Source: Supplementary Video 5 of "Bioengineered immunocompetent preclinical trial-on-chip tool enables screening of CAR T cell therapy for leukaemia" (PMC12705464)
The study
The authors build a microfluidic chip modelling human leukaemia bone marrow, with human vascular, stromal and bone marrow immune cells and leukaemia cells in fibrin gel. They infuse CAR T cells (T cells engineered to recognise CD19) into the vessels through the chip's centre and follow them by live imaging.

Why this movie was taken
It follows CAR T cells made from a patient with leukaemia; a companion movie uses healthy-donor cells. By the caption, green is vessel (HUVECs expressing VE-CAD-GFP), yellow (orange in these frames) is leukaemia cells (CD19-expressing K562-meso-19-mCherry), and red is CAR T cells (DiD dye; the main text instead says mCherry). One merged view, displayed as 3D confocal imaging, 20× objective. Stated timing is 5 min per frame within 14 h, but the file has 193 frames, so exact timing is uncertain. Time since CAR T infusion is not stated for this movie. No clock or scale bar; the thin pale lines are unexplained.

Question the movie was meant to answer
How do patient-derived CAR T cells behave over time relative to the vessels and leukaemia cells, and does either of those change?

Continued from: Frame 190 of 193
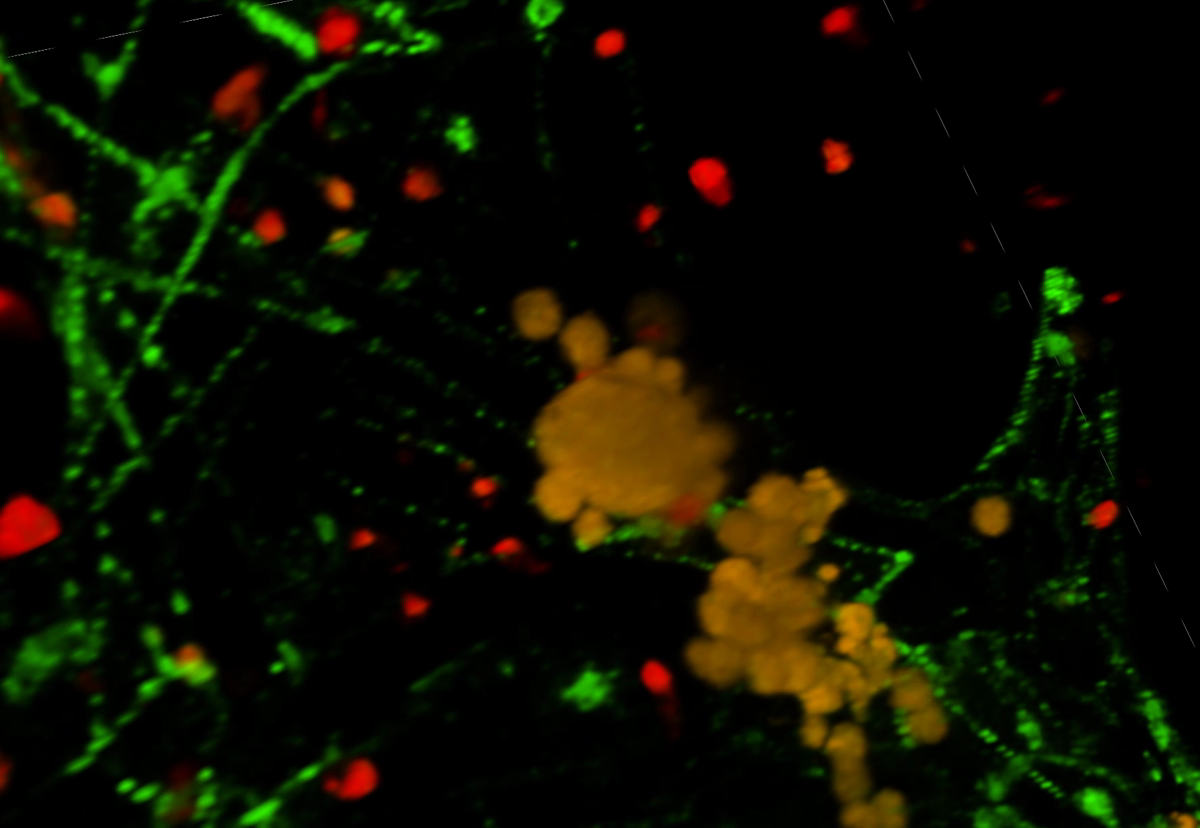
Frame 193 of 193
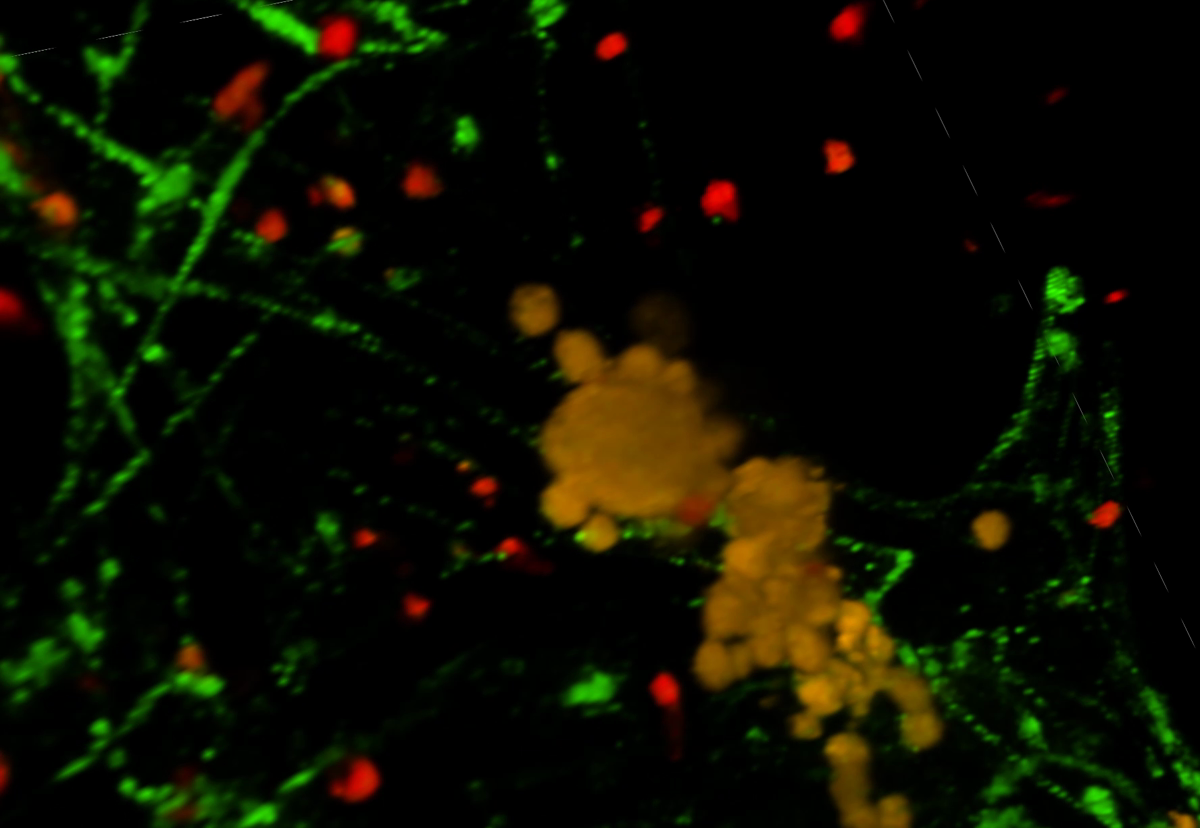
The CAR T cells are still visiting and leaving targets in these last frames. A small, slender DiD body moves away from the trunk in three steps and ends against the resident CAR T cell where the lone leukaemia cell broke up. The remnants there have already faded, so this looks like an encounter between CAR T cells on patrol rather than a fresh attack. The CAR T cell over the dim second companion disappears at once, yet the companion stays dim, so the T cell was not simply masking its mCherry. A large CAR T cell leaves at the field's edge, while the one below the giant barely advances.

The leukaemia clump packs tighter as its upper lobes turn granular, consistent with continuing apoptosis. A faint CAR T signal appears within or over it in the last frame, giving slight support to a hidden killer.

The giant keeps its mCherry, lobes and lodged CAR T cell to the end, and the dotted VE-cadherin network persists. Overall, these patient-derived CAR T cells search actively but are followed by only slow, patchy leukaemia damage, with most targets surviving contact; no control here separates killing from spontaneous death.

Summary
In this rebuilt marrow, CAR T cells must leave the endothelial network, crawl through fibrin and engage CD19 on leukaemia cells. Times are approximate: about 14 h by the caption, 16 h at 5 min per frame. About 13 CAR T bodies are visible at frame 1 and about 26 by frame 66 (5 h), with little rise afterwards. They apparently leave the trunk near one fork, first out and back (frames 7–10) and then in bursts (frames 15–66, 1–5.5 h); they crawl in both directions, reverse and often park away from leukaemia. A leukaemia cell near the trunk breaks up within one frame (frame 101, 7–8.5 h) after some 25 frames of contact with a small CAR T-labelled body, and its remnants later fade. The giant leukaemia cell, with a CAR T cell lodged at its edge, becomes lobed from frame 119 (8.5–10 h) but keeps its mCherry. The clump fragments in part by frame 190 (14–16 h). VE-cadherin-GFP falls smoothly to about a sixth of its first value, though an endothelial framework remains.

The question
Partly. Patient-derived CAR T cells appear to leave vessels, patrol the matrix and touch leukaemia cells (frames 7–66), but contact seldom leads to visible destruction. The best-supported killing is near the trunk (frames 75–166); the clump's late fragmentation (frames 166–193) is damage of unproven cause. Visible leukaemia area ends only about a tenth below its start. In the healthy-donor movie, visible CAR T bodies rise about fourfold rather than twofold and leukaemia area falls by about a third, which fits weaker patient cells, but each is one field seen from a different view. VE-cadherin-GFP falls along almost the same curve in both movies, so bleaching is the likeliest main cause; faster loss along the strands (frames 1–107) and curved strand (frames 107–124) may add real retraction or junction loss. Parked CAR T cells also fade, so late counts may be low. Projection cannot prove transmigration or contact, and without a death reporter or an untransduced T-cell control, CAR-specific killing is not established.

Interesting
CAR T cells repeatedly use one fork (frames 7–66), at least one going back through it. Loose junctions, local adhesion molecules or a matrix tunnel could make it permissive; in other endothelium, uneven ICAM-1 sets such hotspots (PMC9827561). I am moderately sure of the repeated path, unsure of true exit. Optical sections with labelled lumen and fibrin, plus ICAM-1 blockade, would test this.

The giant leukaemia cell erupts into lobes yet keeps its mCherry, with CAR T cells lodged at its edge and in a cleft beside it (frames 28–193). A giant cell in the healthy-donor movie erupts just as quickly with no CAR T cell visible nearby, so the eruption is probably a property of giant K562 cells, perhaps multipolar division or cortical blebbing. Its persistence is clear; resistance to killing is a guess. Chromatin, caspase and calcium reporters, with CD19 staining, would separate these.

The clump fragments with almost no visible CAR T contact (frames 166–193). Hidden killers, cytokines or culture stress could be responsible. I am fairly sure of fragmentation, less sure of apoptosis: single leukaemia cells here broke into lobes and rounded up again (frames 88–93 and 153–160). Deeper imaging with a caspase reporter, CD19-negative neighbours, cytokine blockade and chips without CAR T cells would distinguish them.

